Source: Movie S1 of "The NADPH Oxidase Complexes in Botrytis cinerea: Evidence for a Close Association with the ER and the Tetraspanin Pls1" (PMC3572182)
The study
The authors work with the grey mould fungus Botrytis cinerea, strain B05.10. They tag parts of its Nox complexes, enzymes that make reactive oxygen species, with GFP to see where each one sits in the cell, and compare deletion mutants in development and plant infection.

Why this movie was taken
It is part of the localization work on BcNoxR, the putative regulatory subunit of the Nox enzymes. Conidia (asexual spores) of the wild-type background carrying a gfp-bcnoxR fusion (B05.10:GFP-BcNoxR) were left to germinate in Gamborg B5 medium with 2% glucose and filmed by epifluorescence microscopy. Left panel: GFP fluorescence (green), reporting GFP-BcNoxR. Right panel: the same field in transmitted light. The yellow clock (h:min:s) runs from 0 to about 12 h 45 min; with 52 frames this is about 15 min per frame if the spacing is even. No scale bar is visible.

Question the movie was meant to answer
Where is the GFP-BcNoxR signal in the spores and in any hyphae that grow from them, and does its distribution change over time?

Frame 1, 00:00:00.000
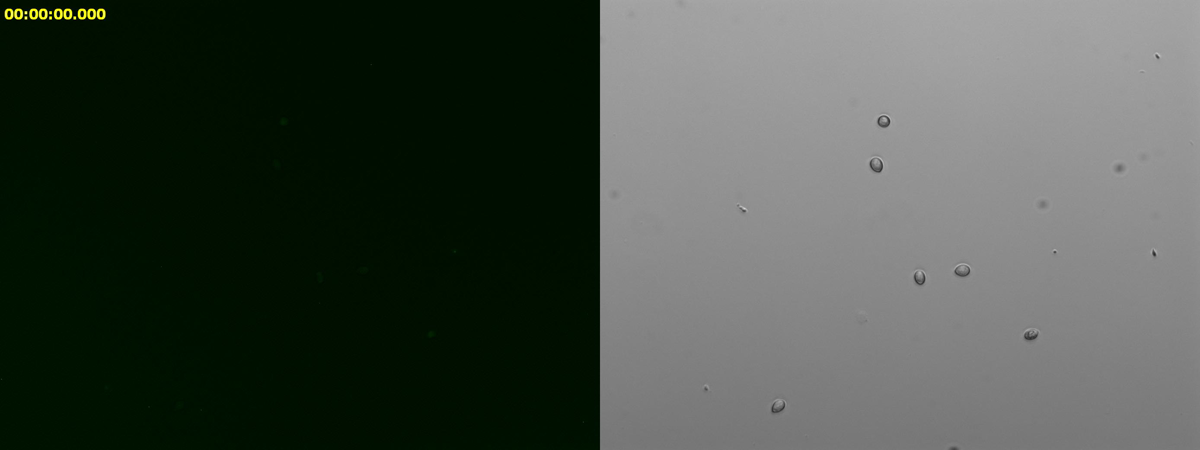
The system is a handful of *Botrytis cinerea* conidia, thick-walled, dormant asexual spores that carry stored reserves and nuclei and wake when given water and sugar. In this and other filamentous fungi, a germinating conidium first swells, then picks a polarity site and pushes out a germ tube, which extends by delivering secretory vesicles to its apex. Nox enzymes are membrane proteins that pass electrons from cytosolic NADPH to oxygen on the far side of the membrane, making superoxide. NoxR resembles p67phox, the soluble subunit that, with Rac GTPase, activates the mammalian phagocyte oxidase, so where it gathers may mark where a Nox complex can be switched on. The movie asks whether GFP-BcNoxR stays spread through the cytoplasm or concentrates somewhere, such as growing tips, as polarity is set up.

At time zero the conidia are still ungerminated: the six in focus are separate, smooth, round to ovoid cells with no germ tube. GFP-BcNoxR is barely above background, with only faint specks at some spore positions. The spores therefore probably hold little fusion protein, or too little fluoresces to detect, and such weak signal could partly be autofluorescence. No subcellular location can be assigned yet.

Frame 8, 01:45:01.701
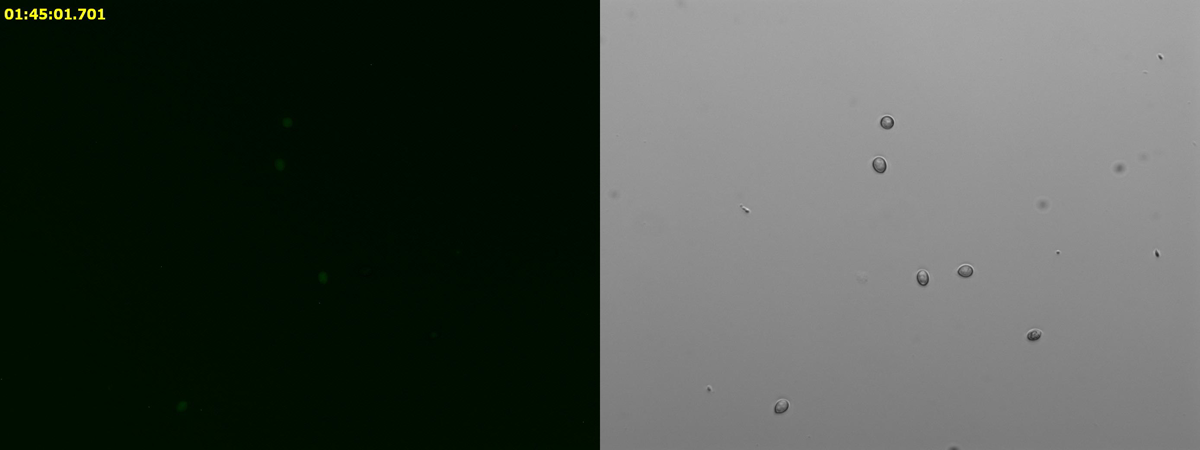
Four of the six conidia are probably breaking dormancy and starting to make GFP-BcNoxR, since their signal rises from almost nothing to a weak glow, clearest from about 1 h 15 min. Waking fungal spores generally rehydrate and resume translation before any germ tube appears, so new synthesis and GFP maturation fit this slow rise. None has a germ tube, but their outlines already enclose roughly a tenth more area than at the start while the dark neighbour has barely grown, so swelling has probably begun. The fusion protein appears spread through the spore body, with no cortical patch marking a future outgrowth site, though at this brightness and resolution a small one could be missed.

The other two conidia, one beside a glowing neighbour, stay dark. They may be dormant or dead, or may lack the construct, because *Botrytis* conidia are multinucleate and can inherit untransformed nuclei. Their initial faint specks faded, as did one on a debris particle, so those specks were more likely autofluorescence than fusion protein.

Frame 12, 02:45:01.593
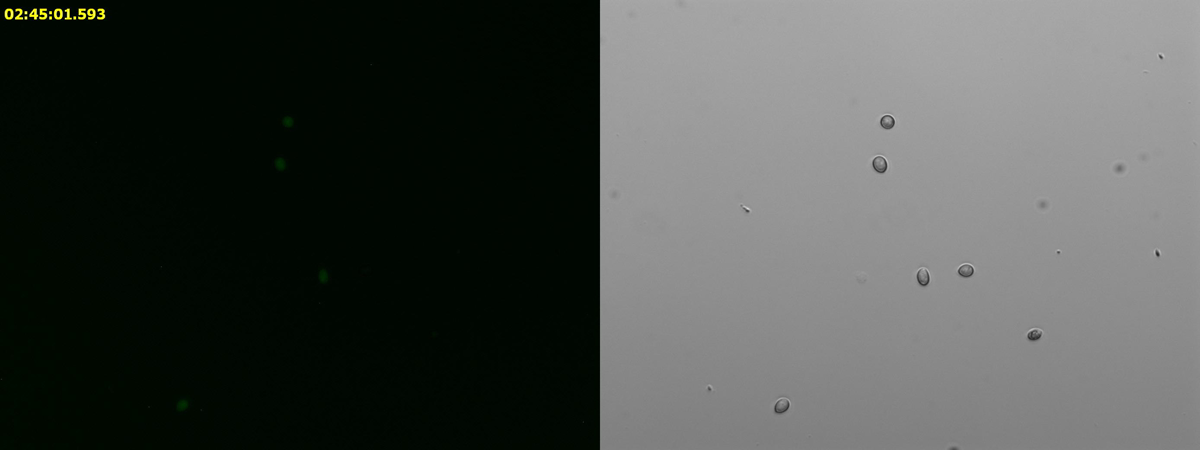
The same four conidia are swelling and probably still accumulating GFP-BcNoxR, as their glow brightens modestly over the hour. The rise isn't just a change in contrast, because the surrounding background dims over the same period. Continued translation and GFP maturation in reawakened cytoplasm would explain such a slow, gradual gain.

No conidium has produced a germ tube, and their outlines remain smooth and round to ovoid. The four glowing spores now enclose about a quarter to a third more area than at time zero, while the dark neighbour has grown by less than a tenth. Uptake of water with loosening and even addition of wall, the usual non-polar phase of conidial germination, would enlarge them this way. The fusion protein fills the spore bodies without a resolvable cortical patch, which suggests that most of it is cytoplasmic for now. A small membrane-bound pool could be hidden under this diffuse, out-of-focus light.

The two dark conidia remain without clear signal, and the second shows no consistent size change. An hour more makes a brief delay in expression less likely, but does not separate dormancy or death from absence of the construct; germination without fluorescence would favour the last.

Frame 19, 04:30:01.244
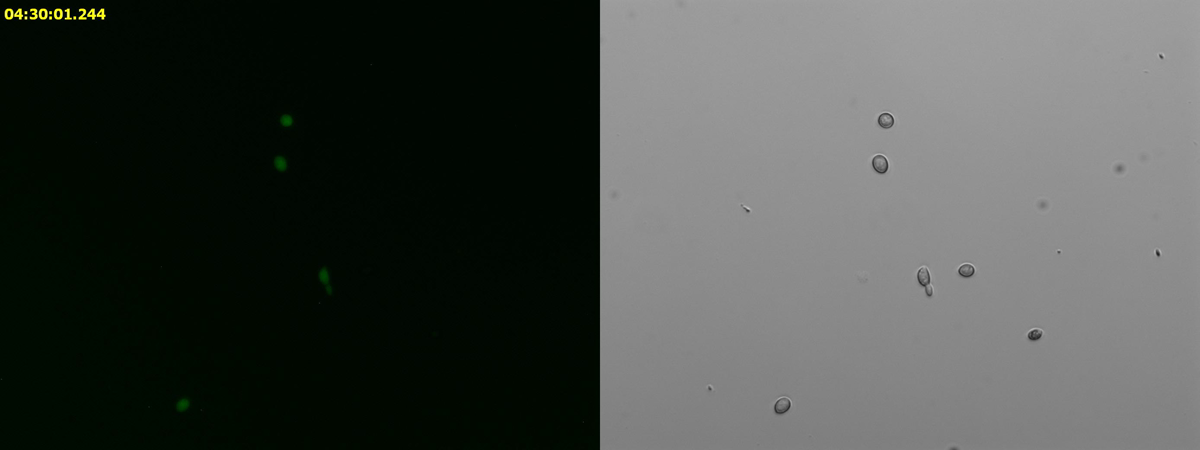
One conidium has now broken symmetry and put out a germ tube: the glowing spore beside a dark neighbour comes to a slight point at one end of its long axis by 3 h 30 min, bears a distinct bud there by 3 h 45 min, and has a tube somewhat shorter than the spore by 4 h 30 min. Polarized secretion and local wall synthesis, probably organized by Rho-type GTPases and the cytoskeleton, would drive this outgrowth.

GFP-BcNoxR enters the new tube. It is dimmer there than in the spore, as expected for a thinner volume of the same cytoplasm, and there is no resolvable bright apical cap. A largely cytoplasmic pool fits, though a small tip pool could be missed.

The other three glowing conidia also brighten and keep swelling without germinating, so accumulating fusion protein does not by itself set the time of outgrowth. The two dark conidia remain dark and ungerminated, leaving the cause of their darkness open.

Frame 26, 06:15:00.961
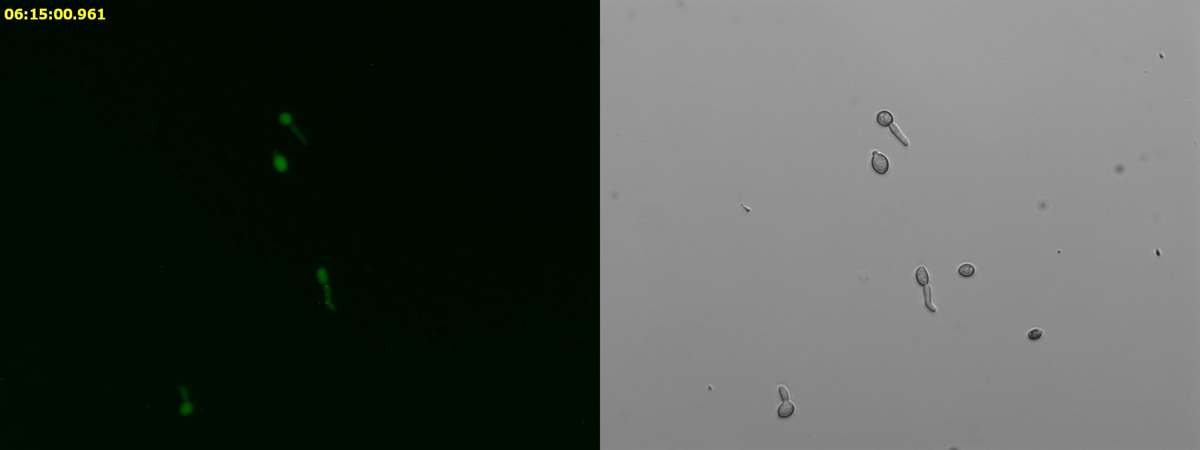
The fluorescent conidia are now establishing polarity one after another. The upper round spore shows a bump at 4 h 45 min, and its tube reaches about one and a half spore diameters. The lowest spore goes from smooth at 5 h to clearly tubed by 5 h 30 min, then lengthens little. The last shows a nub by about 6 h while being the brightest, so abundant GFP-BcNoxR again does not predict early outgrowth. Its fusion protein is probably still concentrated in one compact cell body.

GFP-BcNoxR extends through all three established tubes, without a steady apical cap. In the first germling, whose tube bends near its tip, small brighter spots now stand out along the tube. They may be vesicle- or endomembrane-associated pools, or cytoplasm between vacuoles; at this resolution neither can be assigned.

All four fluorescent spores have germinated, while both dark ones have not. This favours dormancy or death over simple absence of the construct.

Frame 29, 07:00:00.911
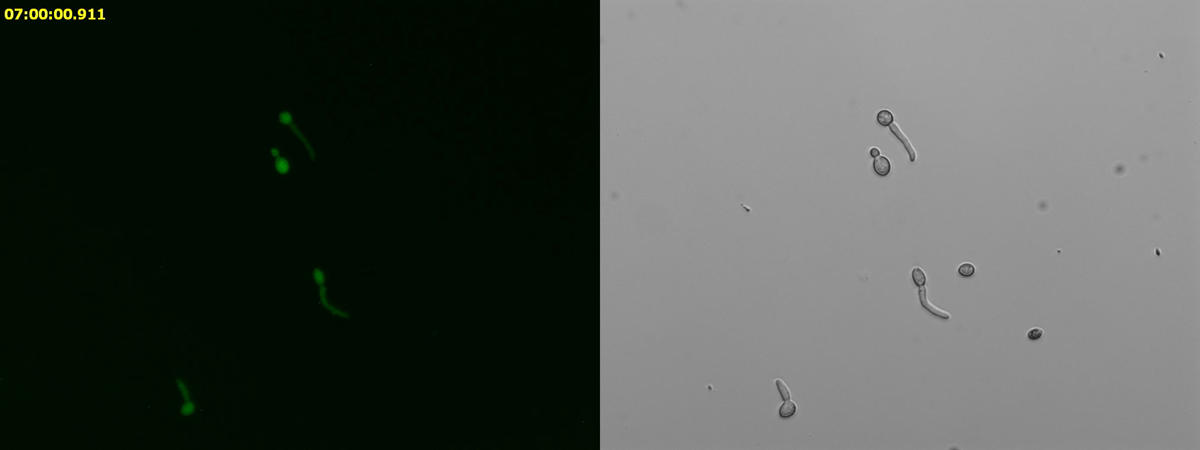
The germlings are now mainly extending by tip growth. The first germling gains about three quarters of a spore length in 45 minutes, all of it beyond the bend. The bend stays as a fixed elbow, as expected if older wall has stiffened while secretion and wall synthesis continue at the apex. The upper germling lengthens by a similar amount and begins to curve, while the lowest gains about half as much. The last germling's nub becomes a rounded outgrowth with a narrow neck; it may not yet have narrowed into a tube, or may be growing partly along the viewing axis.

GFP-BcNoxR follows the cytoplasm into all this new growth, including the rounded outgrowth, still without a bright apical cap. Small spots persist as a class but change position and number between frames, and a few now show in other germlings. This makes mobile vesicles or endomembranes more plausible than fixed wall sites, though 15-minute sampling cannot track individual spots. Both dark conidia remain ungerminated.

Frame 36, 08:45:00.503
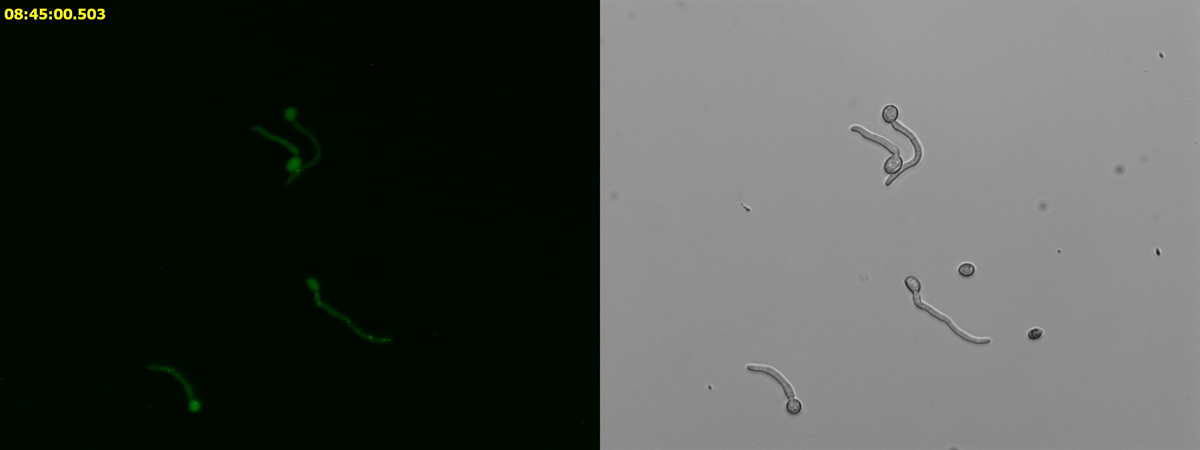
The germlings are now in sustained tip growth. The tubes of the first and upper germlings about double, the lowest more than doubles, and the brightest conidium's rounded outgrowth narrows into a tube by 7 h 30 min. That outgrowth was therefore an early germ tube. The upper tube curls past the neighbouring spore without visibly stopping or fusing, so its turn cannot be called attraction. A cross-wall shows partway along it by about 8 h 30 min, so this germling is dividing into compartments while its tip still extends.

GFP-BcNoxR continues into the new growth, but its spots become more distinct. From about 8 h, the first germling's brightest spots lie mainly in its distal half, often behind the apex, and stay near the advancing tip. Spots also appear in the brightest germling's tube and later in the lowest. Vesicles or endomembranes carried forward with cytoplasm would fit, though no compartment marker identifies them. The upper tube extends steadily through most of this period with only faint spots, so conspicuous ones are not required for extension.

The first, upper and brightest spore bodies dim while the lowest brightens under the same illumination. Bleaching alone therefore does not explain the dimming; cytoplasm moving into the tubes and expanding vacuoles probably do. Both dark conidia remain ungerminated.

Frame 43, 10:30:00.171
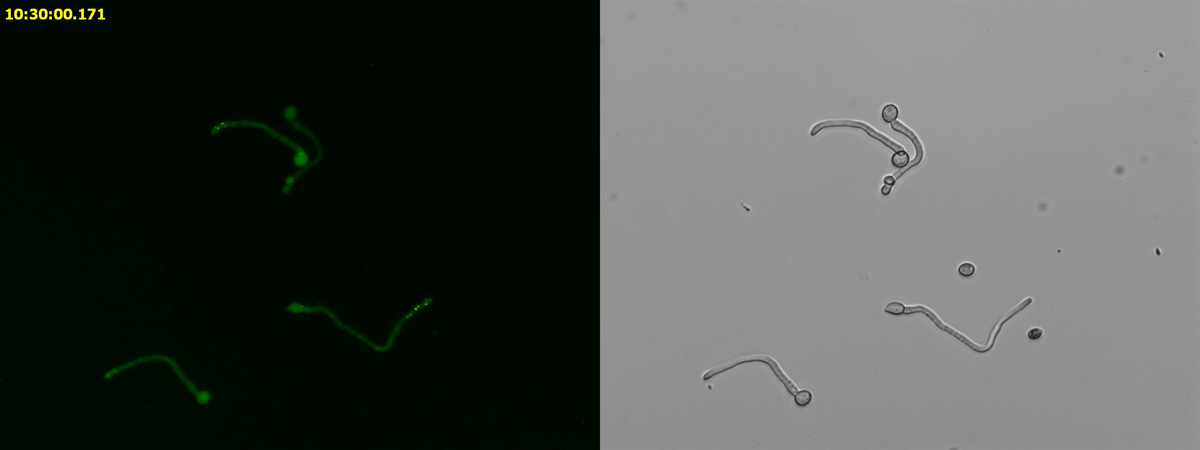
Three germlings are sustaining tip growth, and the first and lowest add about 1.3 and 1.6 times as much tube as in the previous 1 h 45 min, but the upper one has changed mode. Its tube slows from about 9 h and stops by about 10 h, while its end rounds into two bead-like bodies, the first clear by 9 h 30 min. Loss of focused secretion, with wall expanding more evenly, could explain this; a tip growing along the viewing axis, or early appressorium-like differentiation, is also possible. The first germling's spore swings round and its old elbow flips to the other side, as expected if an unanchored germling rolls about its long axis, so its tip's sharp turn from about 9 h may be partly a change of view.

GFP-BcNoxR spots now gather more tightly in the distal segments of the three extending tubes, including several at or just behind the apex, while the older tube carries mostly diffuse signal. The cluster stays with each advancing tip. In the upper germling, however, conspicuous spots reach the end only as it slows, around 9 h, persist for about half an hour and become few by 10 h, leaving mostly diffuse signal in the beads. Spots thus accompany rapid extension in three tubes but also collect at a tip that is stopping. Delivery of vesicles or endomembranes could explain both, but Nox activity is not reported.

Both dark conidia remain ungerminated.

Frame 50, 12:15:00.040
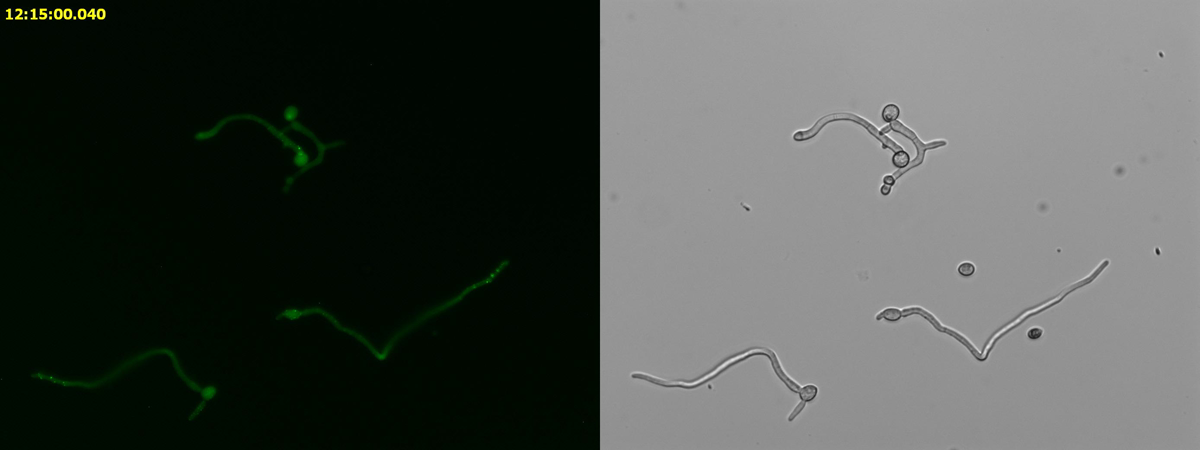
The germlings are now establishing additional growth sites while two primary tubes extend about 1.5 times as fast as in the previous interval. The lowest conidium buds a second germ tube by 11 h 15 min, roughly at right angles to the first in this view, and the first germling shows a nub at its free spore end by 12 h. The stalled upper germling bulges from the outside of its bend, just beyond its cross-wall, by 11 h 15 min and branches there, so it is alive and has repolarized elsewhere. A later short outgrowth beside its spore reaches the neighbouring tube; whether they touch or fuse is unresolved.

GFP-BcNoxR spots travel with the fast tips of the first and lowest germlings. The brightest germling's tube slows, hooks, rounds at its end and stops by about 12 h. Its spots fade there, and a small bump shows on its older part by 12 h 15 min. The lowest germling's second tube already carries spots at 11 h 30 min, when shorter than the spore, whereas the upper branch stays diffuse, so conspicuous spots can join a new outgrowth but may not be needed to start one. Spots also appear in or near some spore bodies, possibly endomembranes supplying new sites. The upper spore brightens most where a small round profile appears, probably an outgrowth seen end-on. The dim middle stretches of the long tubes are out of focus, so they do not show depletion. Both dark conidia remain ungerminated.

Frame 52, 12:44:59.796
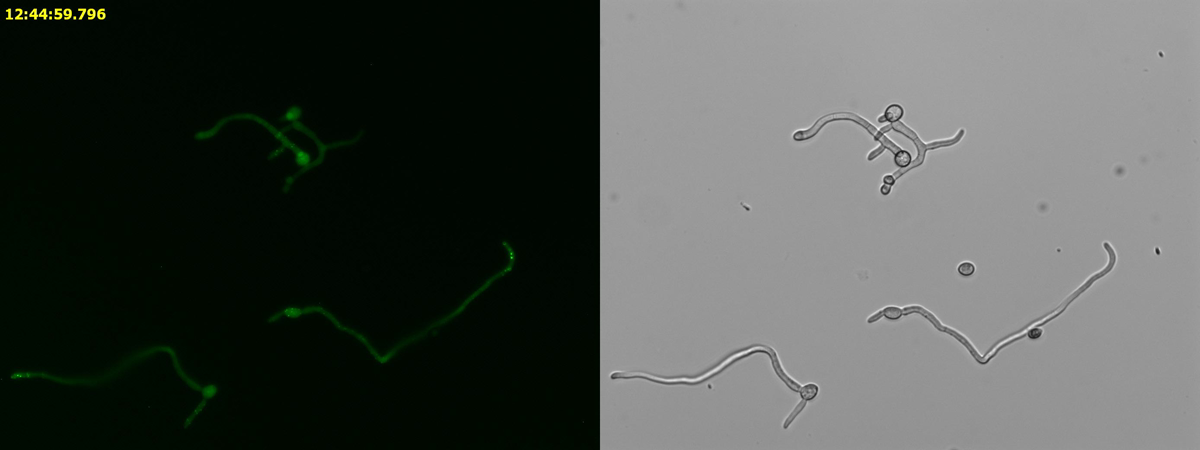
The germlings are building a small branched network, and those whose main tubes stalled are repolarizing elsewhere. The brightest germling's hooked tube stays stopped while a tiny bump on its older part, near the spore, becomes a short branch. The upper germling's branch lengthens and curves, and the small round profile on its spore becomes another outgrowth projecting from the side. Its earlier short outgrowth now overlaps the neighbouring tube and shows beyond its far edge, so it probably passes over or under, without visible fusion. The first germling's nub becomes a short second tube, while its main tip hooks back sharply.

GFP-BcNoxR spots shift with the moving tips: they cluster in the first germling's fresh curve and compact close to the lowest germling's apex. They also continue in the lowest germling's second tube and appear in the brightest germling's new branch. The dim upper branch still grows without obvious spots. Over the movie, the signal goes from diffuse to diffuse plus mobile, tip-enriched spots, probably vesicles or endomembranes, without a steady apical cap that can be resolved here. Both dark conidia never germinate.

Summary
*Botrytis cinerea* conidia are dormant spores that wake in sugar medium, swell, resume protein synthesis, choose a polarity site and extend a germ tube by delivering secretory vesicles to its apex. Here, four of six conidia gained GFP-BcNoxR signal from about 1 h 15 min, probably through renewed translation, and swelled by about a quarter to a third in outline area by 2 h 45 min, before any visible outgrowth. They then germinated one by one between about 3 h 45 min and 6 h, and not in order of brightness. Tip growth dominated from about 7 h, and two of the tubes kept accelerating to the end. From about 8 h, spots of fusion protein became conspicuous in the distal parts of extending tubes. The upper germling's tube slowed from about 9 h, stopped by about 10 h and rounded into beads; the brightest germling's tube stopped by about 12 h. Both later grew from new sites, and the other two germlings added second tubes, from about 11 h 15 min and 12 h. Two dark conidia never germinated.

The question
The movie answers this partly. GFP-BcNoxR is barely detectable at 0 h and diffuse through four spores at 2 h 45 min. It extends through spores and germ tubes at 7 h, when only small, inconstant spots stand out. By 10 h 30 min, bright spots cluster at or behind the apices of three extending tubes, over a diffuse background. At 12 h 45 min, spots remain near the two fast tips and also occur in some spore bodies and young outgrowths. The distribution therefore changes, without a steady apical cap at this resolution. The paper's confocal movie of this strain at about 12 h adds detail: one hypha keeps a bright body just behind its apex throughout about 28 minutes, while granules appear to join it from behind. The spots are probably vesicles or endomembranes, but there is no compartment marker, and widefield resolution and 15-minute sampling leave their identity and any thin membrane pool unresolved. Nox activity is not reported; in *Epichloë*, NoxR–RacA contact was seen at cell-fusion sites but not at hyphal tips (PMC5785021), so tip spots need not be active complexes.

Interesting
First, spots follow the fast tips and become more conspicuous as those tubes accelerate, so they may belong to tip-directed membrane traffic. The link to extension is loose: the upper tube extended steadily with only faint spots, then gained bright ones as it slowed and lost most of them once stopped; one dim branch grew without any obvious ones; and the confocal hypha kept its apical body while advancing only about half its width. Confidence is low to moderate. Fast confocal imaging with FM4-64, vesicle or ER markers and free GFP, plus reversible actin or microtubule inhibition, would test this.

Second, stalled germlings start branches, and growing ones add second tubes from the spore. Loss of a dominant tip may release other sites, but the growing germlings show that stalling isn't required. Confidence is low; laser-ablating single tips and timing new outgrowths against controls would test it.

Third, all four conidia that gained early signal swelled and germinated and neither dark one germinated, so the signal may report metabolic waking. The paper's GFP-BcPls1 movie shows no detectable spore glow at these early times, which makes general autofluorescence less likely, although its exposure is unknown. The link is clear here, but with six spores the interpretation is tentative. Viability staining, a constitutive reporter and untagged wild-type spores, as an autofluorescence control, would separate dormancy, death and absence of the construct.

